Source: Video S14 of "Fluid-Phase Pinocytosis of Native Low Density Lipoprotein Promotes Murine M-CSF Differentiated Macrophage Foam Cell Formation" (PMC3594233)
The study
The authors grow macrophages from mouse bone marrow with the growth factor M-CSF and use inhibitors and mutant mice to test which molecules act in fluid uptake and in cholesterol accumulation from low-density lipoprotein (LDL). One uptake route studied is macropinocytosis, in which membrane ruffles fuse with the plasma membrane and form large fluid-filled vacuoles called macropinosomes.

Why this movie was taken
It is one of a set comparing drug vehicle with several inhibitors. Here the drug is 40 µM Y-27632, an inhibitor of Rho-associated kinases. Cells were pretreated for 30 min with the drug without serum or M-CSF, then given fresh serum-free medium with M-CSF (50 ng/ml) and the drug, and filmed during this treatment. Single-panel phase-contrast, 20X objective, 37°C; no fluorescent marker. Images were taken every 10 s for 30 min (180 images); the file repeats some frames. No clock or scale bar is visible in the frames supplied.

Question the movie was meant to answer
Does inhibiting Rho-associated kinases change macropinocytosis in these macrophages given M-CSF, or not?

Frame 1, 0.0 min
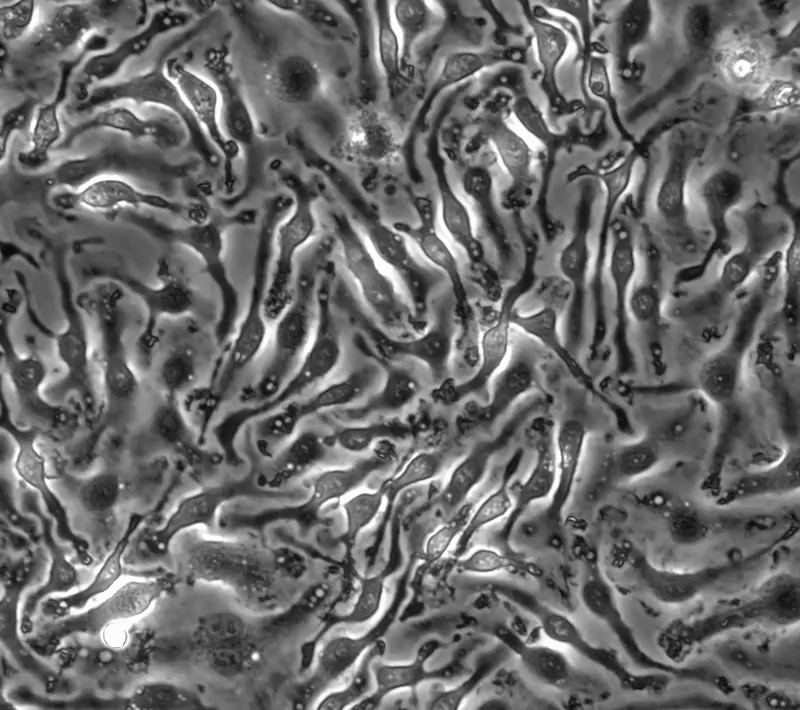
These mouse macrophages take in fluid by macropinocytosis. From other work, M-CSF activates its receptor, CSF1R, and PI3K and Rac signalling then drives actin to push the membrane into ruffles. Some ruffles fold back, fuse with the plasma membrane and trap medium, along with any LDL dissolved in it, in large vacuoles. Rho-associated kinases (ROCK) act largely on the contractile side, raising myosin II activity and, through LIM kinase, stabilising actin filaments. The experiment asks whether ruffle closure and vacuole formation need that activity, or whether M-CSF-driven actin assembly is enough without it.

The cells have already had 30 minutes of Y-27632 without M-CSF, and M-CSF has now been returned. Most are drawn out into spindles with long, thin processes, among a few broad, flat cells. Weak tail retraction under ROCK inhibition could produce this shape, but macrophages grown in M-CSF are often elongated anyway, so only the vehicle movie can separate the two. Many processes end in dark, crumpled folds, probably ruffles, so the cells seem able to fold membrane. Small round phase-lucent bodies lie in some cell bodies and near these folds; they could be macropinosomes, older vacuoles or lipid droplets. One frame cannot show whether any are newly formed.

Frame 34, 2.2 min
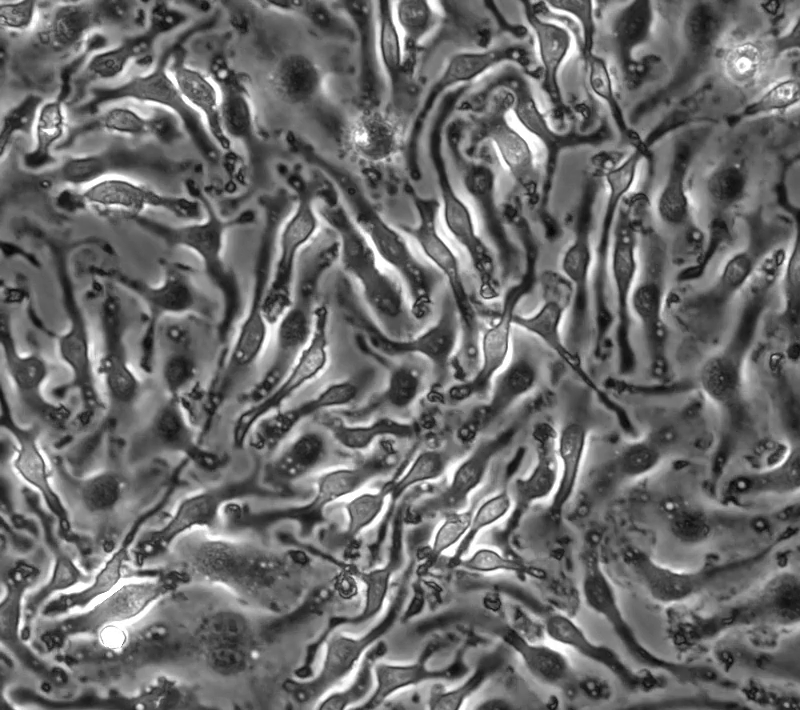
Actin-driven ruffling is running briskly despite the ROCK inhibitor, which makes it likely that the crumpled folds seen at the start are ruffles. At many process tips the folds change shape within about 20 seconds, as expected if actin networks are assembling and collapsing at the membrane. Beside one spindle cell in the lower middle of the field, a fold opens into a large loop and crumples into a rounded, convoluted structure, and at a nearby process end a small fold gives way to a ring with a lucent centre. That ring could be a closing cup or a new macropinosome, but it has to persist and move inward before closure is convincing.

One central spindle cell steadily withdraws its upper process while its body becomes narrower and brighter in phase, probably thickening. Retraction is therefore not abolished; residual ROCK activity, another myosin-activating kinase or loss of adhesion could allow it. Whether ruffling is as frequent as in vehicle cannot be judged here.

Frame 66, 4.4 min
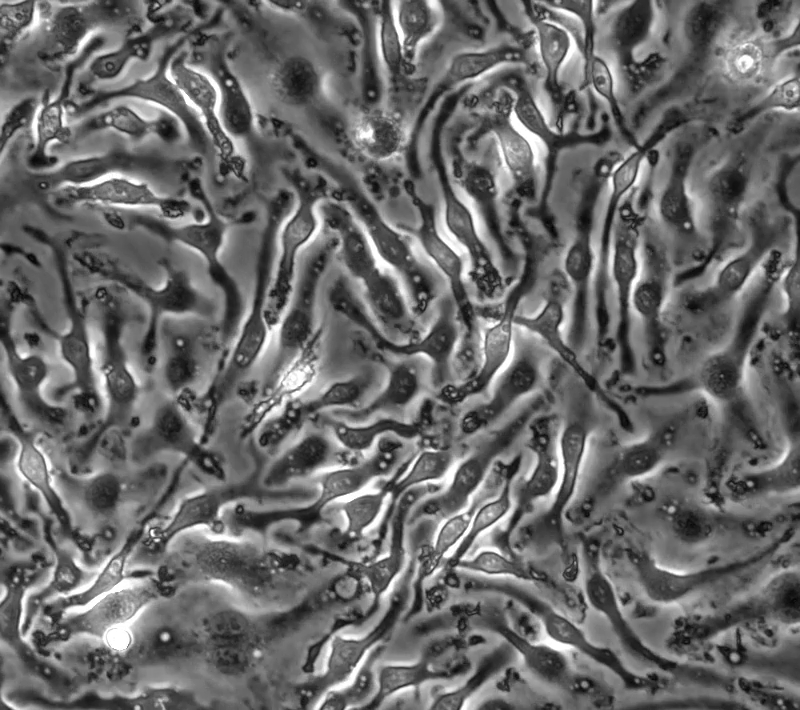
Ruffles can still close into macropinosomes with ROCK inhibited. Beside the lower-middle spindle cell, the convoluted fold from the last note loses its crumpled edge over about a minute and becomes a smooth, round, phase-lucent body that persists through 4.4 min. A collapsing ruffle would simply have faded, so the membrane has most likely sealed around a pocket of medium and then shed its actin, letting the vacuole round up. Phase contrast cannot prove it is cut off from the outside, but its persistence makes closure convincing. Folds elsewhere keep turning over, so M-CSF-driven actin assembly has not run down.

The central spindle cell goes on from retracting to collapsing: its body becomes compact and very bright, trailing thin, spiky strands that are probably retraction fibres still stuck to the substrate. Loss of adhesion with residual contractility would fit; early death or rounding for division are also possible. Its neighbours stay spread, so this is not a general response to the drug.

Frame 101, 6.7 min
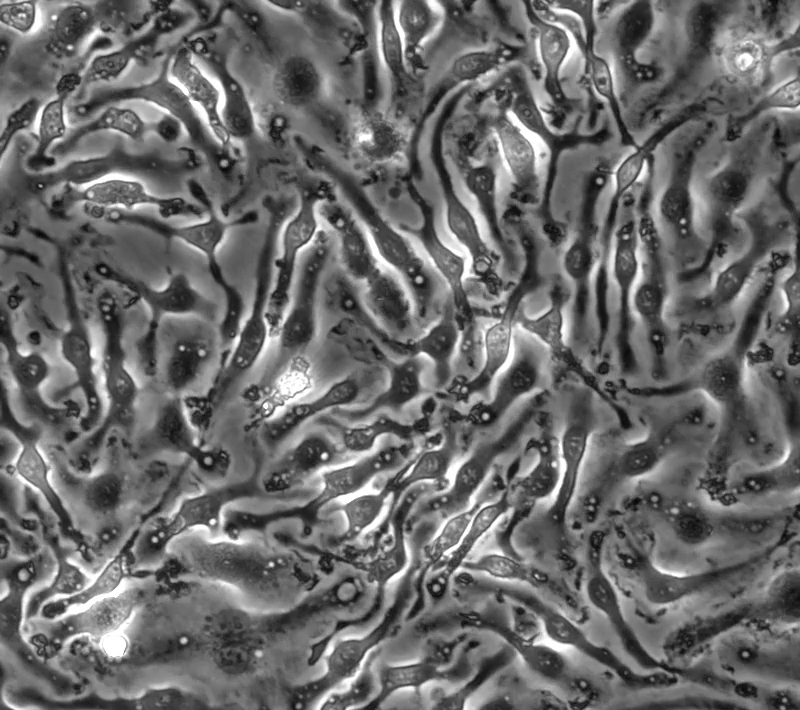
ROCK-inhibited cells keep turning ruffles into vacuoles, so the closure seen earlier was not an isolated event. At a central process tip, a folded, loop-like ruffle crumples and, by about 5.0 min, gives way to a small, round, phase-bright body that stays through 6.7 min, best read as another sealed macropinosome. Other small round vacuoles now stand out in several cells, suggesting uptake across the population, though some may be older vacuoles. A ring at another process end could still be an open cup.

The large vacuole beside the lower-middle cell persists but becomes smaller after about 5.2 min, losing roughly a fifth of its diameter by 6.7 min. Macropinosomes elsewhere shrink as ions and water leave (PMC9203271) and membrane is recycled in tubules, so this is probably early maturation.

The collapsed central cell loses its long upper strand and becomes compact and knobbly. Its rounded protrusions could be blebs or retracting membrane; its fate remains uncertain. Next to it, a thin, wrinkled membrane sheet spreads into a cell-free gap.

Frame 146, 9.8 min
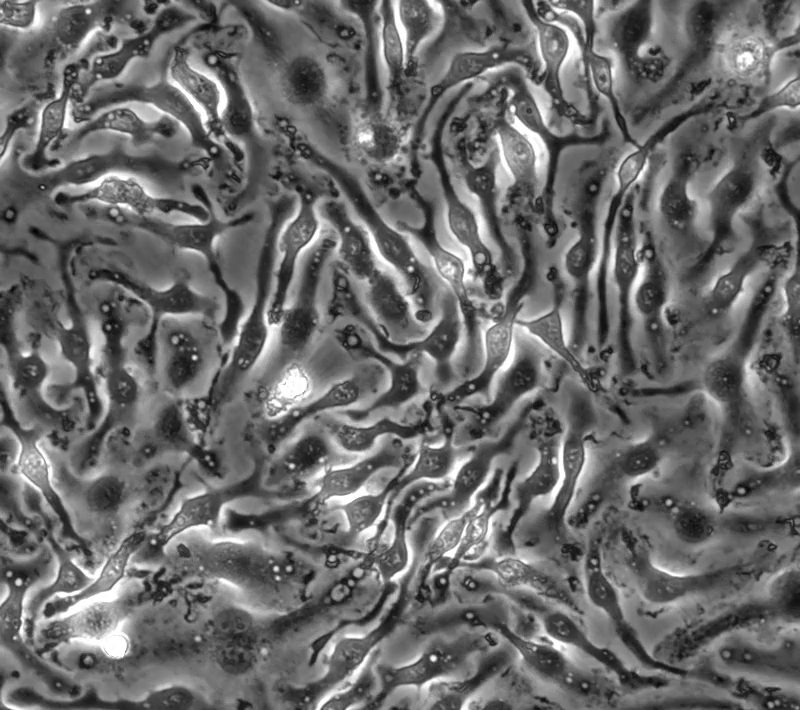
With ROCK inhibited, a flat ruffle sheet can still gather into a cup-like ring. Next to the collapsed central cell, the thin, wrinkled sheet noted earlier crumples into dark folds by about 7.3 min, curls into a loop by 7.8 min and surrounds a lucent centre by 8.8 min. The ring persists to 9.8 min with dark folds along its margin. Actin assembly probably curved the rim inward, with membrane tension or residual myosin helping to narrow it. The remaining folds mean this could be a new macropinosome or a cup that has not sealed.

The large vacuole beside the lower-middle cell continues to shrink, which supports maturation.

Contractility also remains: one of two neighbouring spindle cells below the centre pulls in its long upper process and becomes shorter and brighter in phase, while the other stays extended. The collapsed cell draws in many of its knobs without spreading again; there is no sign of division, but stress or death remains possible.

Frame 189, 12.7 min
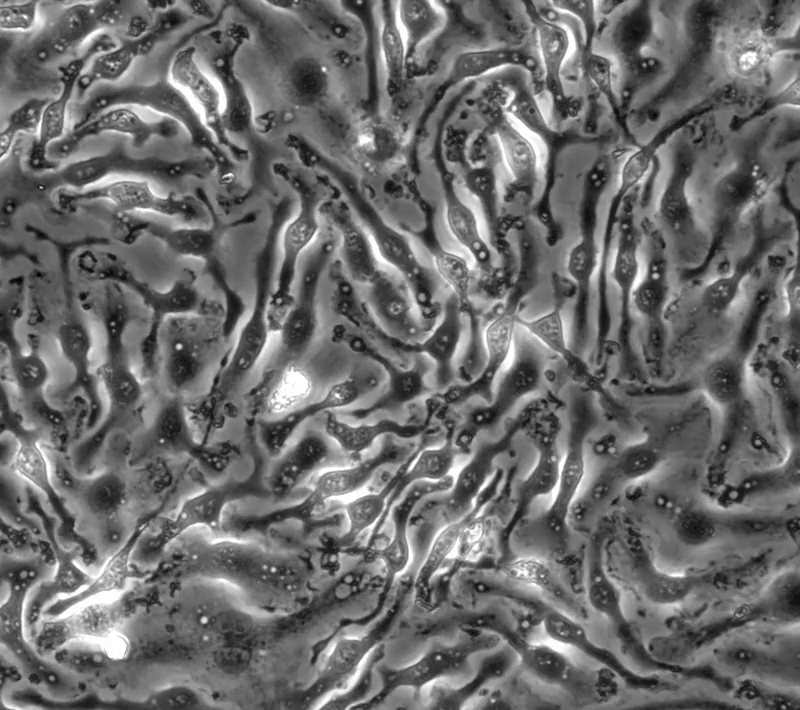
With ROCK inhibited, the ring left open in the last note now most likely completes as a macropinosome. Beside the collapsed cell, it loses much of its surrounding fold by about 10.2 min, then stays a round, lucent body to 12.7 min, becoming smaller and drifting slightly inward along the process. An unsealed cup would more likely have reopened or faded. Persistent ruffles beyond it suggest that actin assembly continues at the tip after closure.

A new cup also starts elsewhere: at a smooth cell margin near the centre, an angular fold rises at about 10.6 min, bends into an arch within half a minute and surrounds a lucent centre by about 11.7 min. The ring is still there at 12.7 min, but dark folds cling to its margin, so it has curled inward without clearly sealing.

A cell beside the retracted spindle also becomes more compact and phase-bright, mostly after 11.7 min, so shape control varies between cells. The collapsed cell stays rounded. Ruffling and probable closure thus persist, but their rates still need the vehicle movie.

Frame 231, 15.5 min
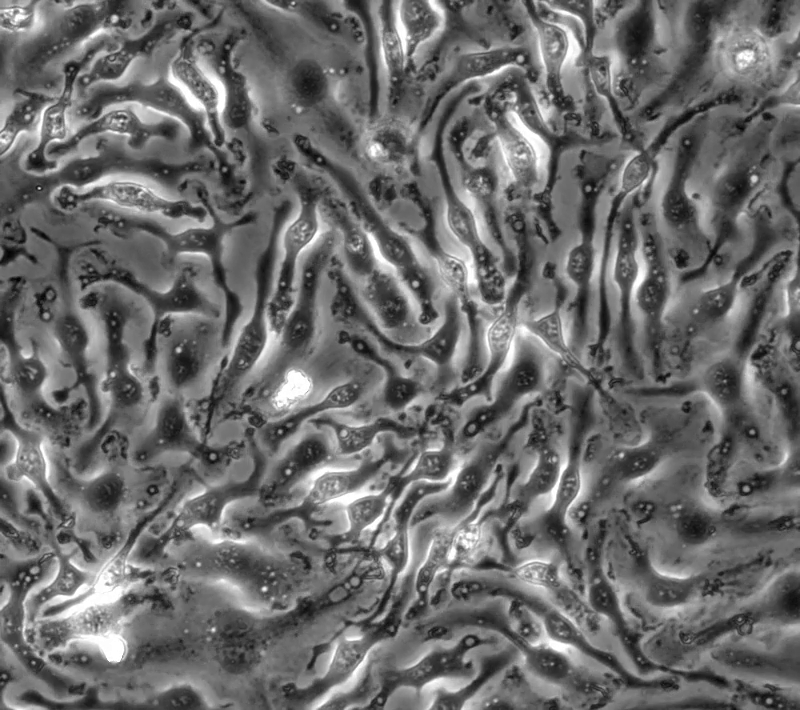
ROCK-inhibited macrophages carry a fold through to a probable macropinosome. Near the centre, the ring seen in the last note raises a second small loop beside it at about 13.4 to 13.8 min. By 14.5 min the main body is a round, dark-rimmed vacuole with a lucent centre, and it persists to 15.5 min as expected after sealing. In the broad cell beside the lower-middle spindle, folds give way to another round, lucent body by about 13.1 min, which settles next to the shrunken large vacuole. One cell can thus take up fluid repeatedly.

A process tip can also fall quiet and restart. The long spindle cell near the centre loses the crumpled folds at its upper tip by about 13.6 min, leaving a smooth point, then builds dark folds there again by 15.0 min. Local Rac-driven actin assembly probably collapses and reignites while CSF1R signalling continues. Beside this cell's flank, a broad, striated ruffle stands up at about 14.4 min and then crumples.

The macropinosome beside the collapsed cell remains small and round. A spindle cell at lower left becomes more phase-bright late in the interval, another sign of residual contractility or weakening adhesion; the collapsed cell stays rounded.

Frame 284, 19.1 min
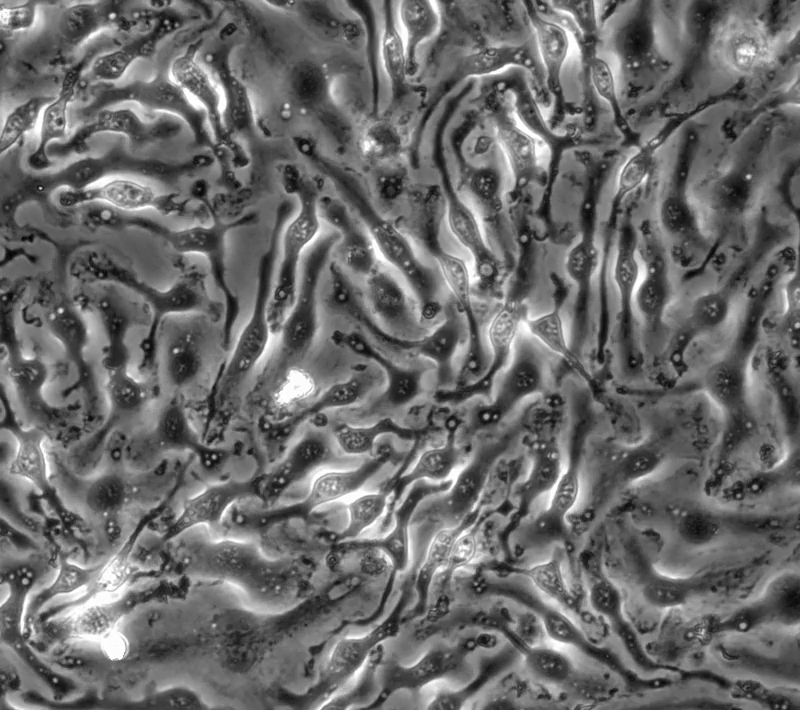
ROCK-inhibited macrophages are turning several ruffles into probable macropinosomes well into the M-CSF treatment. The clearest is at the upper tip of the long central spindle cell, where ruffling had just restarted: its folds surround a lucent centre by about 16.0 min and become a smooth, dark-rimmed vacuole by 16.5 min that persists to 19.1 min. A quiet tip can therefore restart ruffling and complete uptake within a few minutes. The ruffle beside its flank also gives way, by about 17.2 min, to a round, dark-rimmed body. At the lower tip of a spindle cell in the upper central group, another lucent vacuole emerges from the folds by 17.6 min and stays.

Where several processes meet near the centre, crumpled folds give way by 17.9 min to a smooth, dark-rimmed body with a lucent centre. It is still there at 19.1 min, as expected for a sealed vacuole rather than a passing fold. At the tip of a long cell in the lower middle, an angular loop of membrane gathers into a round, convoluted structure by about 17.9 min; its folded edge suggests actin is still remodelling it, so closure is unproven.

The collapsed cell neither respreads nor divides, while most neighbours stay extended and ruffling. Thus ROCK activity seems dispensable for probable closure, although partial inhibition or a slower rate remains possible.

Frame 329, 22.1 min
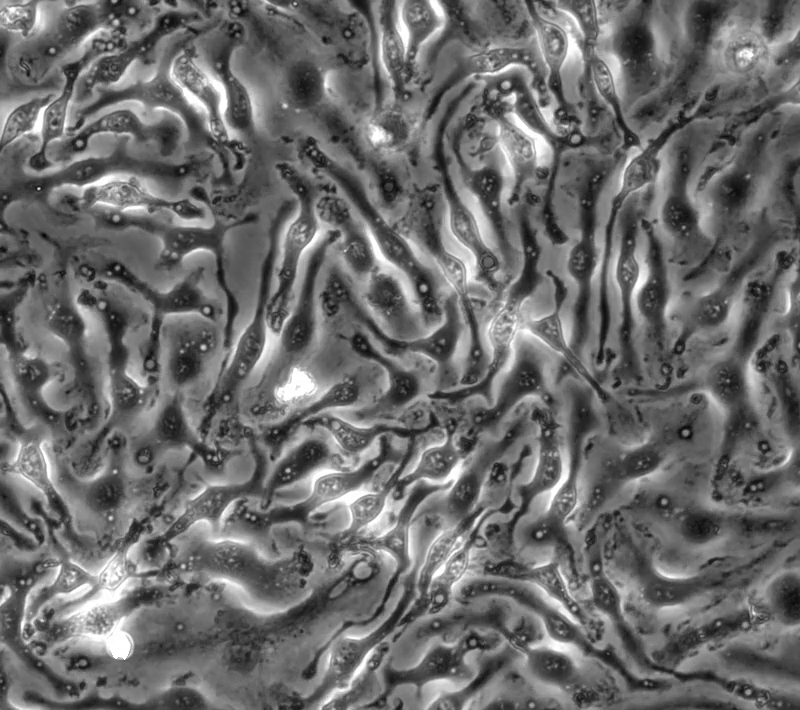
ROCK-inhibited macrophages complete another probable macropinosome, resolving the convoluted structure left open at the long cell's tip in the lower middle. Its folds give way to an irregular, lucent pocket by 19.6 min, which rounds into a smooth body by 21.1 min and persists to 22.1 min. The rounding probably reflects closure followed by loss of the surrounding actin coat. It lines up with the older vacuoles of the same broad cell, now smaller, so this margin has taken in fluid repeatedly. A curved fold appears beside it as it settles, so M-CSF-driven protrusion probably continues there after uptake.

Where several processes meet near the centre, the dark-rimmed body from the last note keeps its lucent centre until about 20.7 min. Fresh folds then crowd over it, and only a small round body remains at the same place at 22.1 min, as expected if a sealed vacuole shrank, although the folds make its identity uncertain.

A compact, phase-bright spindle cell at upper left lengthens the ruffled process it already had; by about 20.7 min the tip is a dark swelling holding a small lucent vacuole. Its body stays compact and bright, so a rounded-up cell body does not prevent protrusion or probable uptake. The collapsed cell stays rounded.

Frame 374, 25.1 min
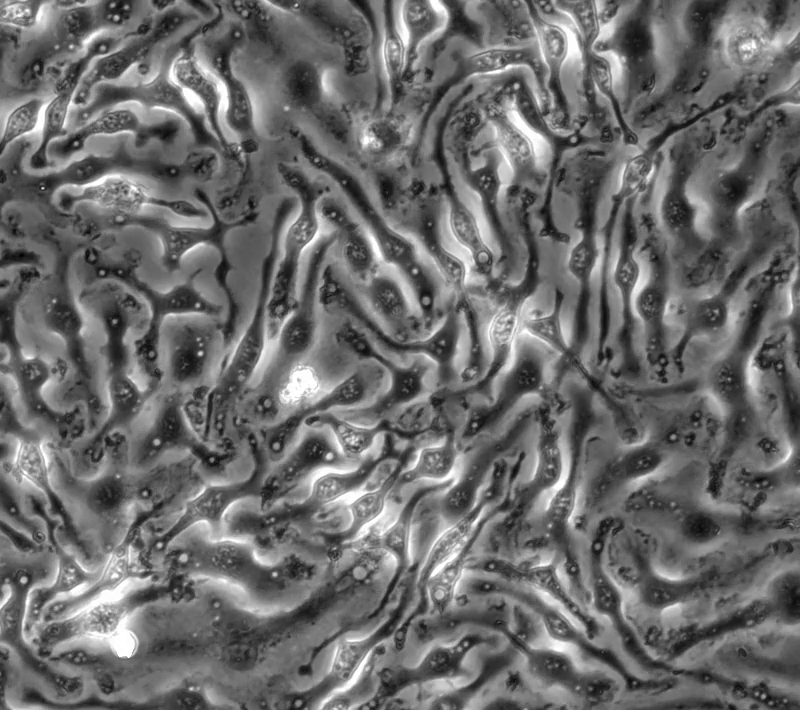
With ROCK still inhibited, a ruffle that seems to fail can regather and probably take up fluid. At a process end left of the long central cell, a rounded, convoluted ruffle breaks down between 22.7 and 23.1 min into small dark folds. These curl into a small ring around a lucent centre by about 23.5 min. By 24.3 min a small, bright, dark-rimmed body sits there, and it moves inward and persists to 25.1 min. The first actin network probably disassembled before its rim fused, and a second, smaller cup then formed from the same patch and most likely sealed.

The larger vacuole at the lower tip of a spindle cell in the upper central group, present since about 17 min, is partly covered by passing folds from about 22.6 to 23.7 min and then stands clear again, smooth and round, to 25.1 min. Surviving for some eight minutes while ruffles come and go over it argues that it is sealed; this is persistence, not a new closure.

The lower-middle macropinosome shrinks markedly, consistent with continued maturation. The collapsed cell's surface becomes knobbly again, possibly through blebbing, without respreading.

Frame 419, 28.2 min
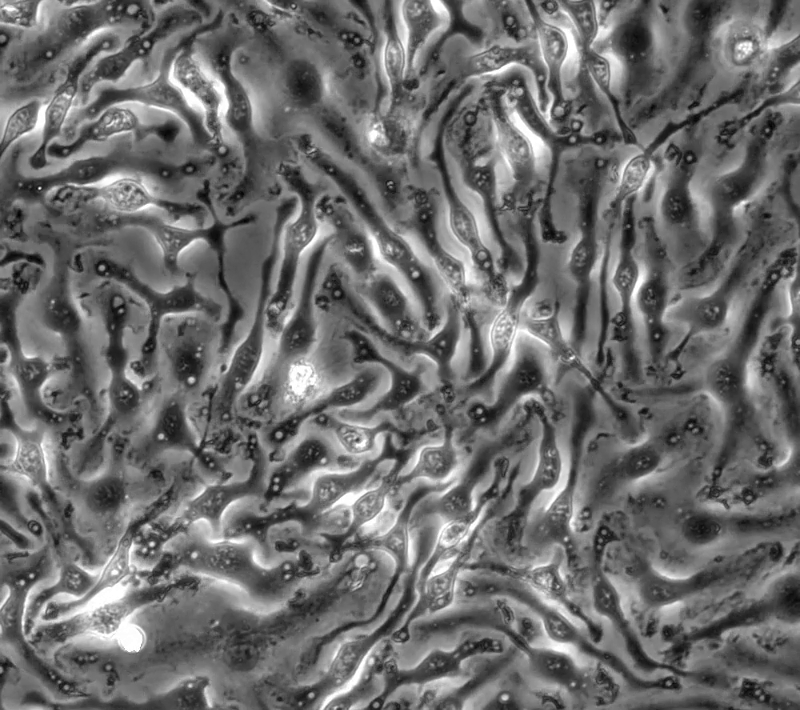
ROCK-inhibited macrophages are still folding membrane and probably sealing vacuoles nearly 30 minutes after M-CSF return. In the broad cell of the lower middle, folds close to the earlier macropinosome clear from about 26.8 min and a new lucent pocket rounds up beside it by 27.6 min, persisting to 28.2 min; the same margin has probably taken in fluid yet again. Near the centre, where several processes meet, a small ring appears by about 25.6 min, turns into a rounder body with folded edges by 27.0 min and becomes a smooth, dark-rimmed vacuole beside an older one by 27.8 min, probably a newly closed macropinosome.

Just beyond it, a process tip raises a loop of membrane by 26.7 min that crumples into dark folds without a clear vacuole: a probably abortive ruffle, or one not yet closed. The round body in the upper central spindle cell becomes smaller and less distinct, as a maturing macropinosome would.

Contractility also remains: a long spindle cell in the lower middle shortens into a compact, phase-bright body, mostly between 26.2 and 27.2 min, again pointing to residual myosin activity or weakened adhesion. The collapsed cell stays knobbly and unspread. Only counts against vehicle can show whether uptake is slower.

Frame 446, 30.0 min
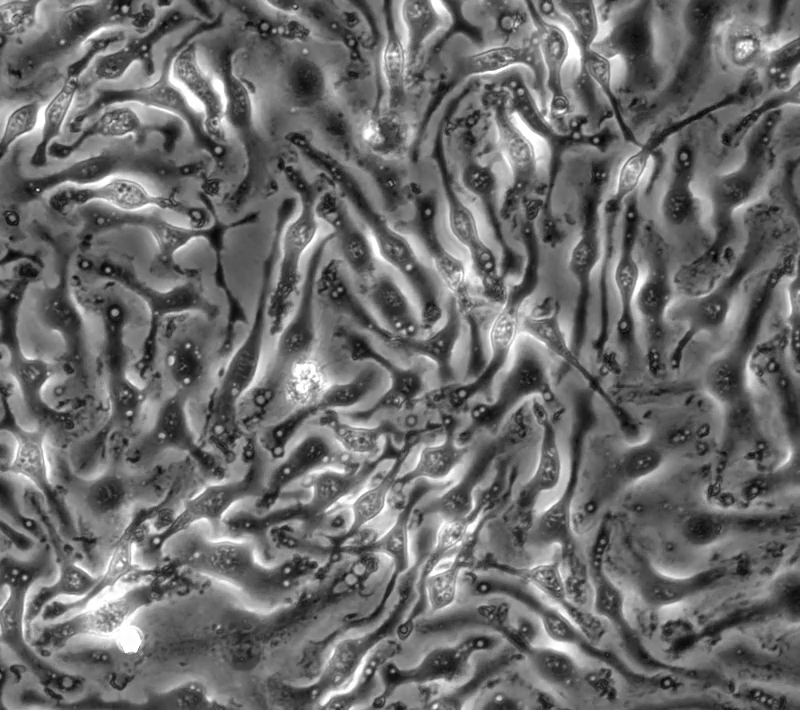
ROCK-inhibited macrophages are still making probable macropinosomes at the end of the 30 minutes. In the crowded group below the collapsed cell, a long, folded loop beside an existing round vacuole crumples by about 28.8 min. Two or more smooth, lucent bodies then stand together there from 29.1 to 30.0 min, so the ruffle has probably sealed around medium, perhaps in more than one pocket. A ring at a process tip in the upper left group appears too late to tell cup from vacuole.

A compact, phase-bright cell just below the collapsed one flattens and lengthens from about 28.8 min, so compaction can reverse. The collapsed cell stays knobbly and unspread.

Across the movie, M-CSF-driven ruffling and probable closure continue with Y-27632, suggesting that full ROCK activity is not essential for either. Whether their frequency or vacuole size changes needs counts against vehicle; incomplete inhibition cannot be excluded.

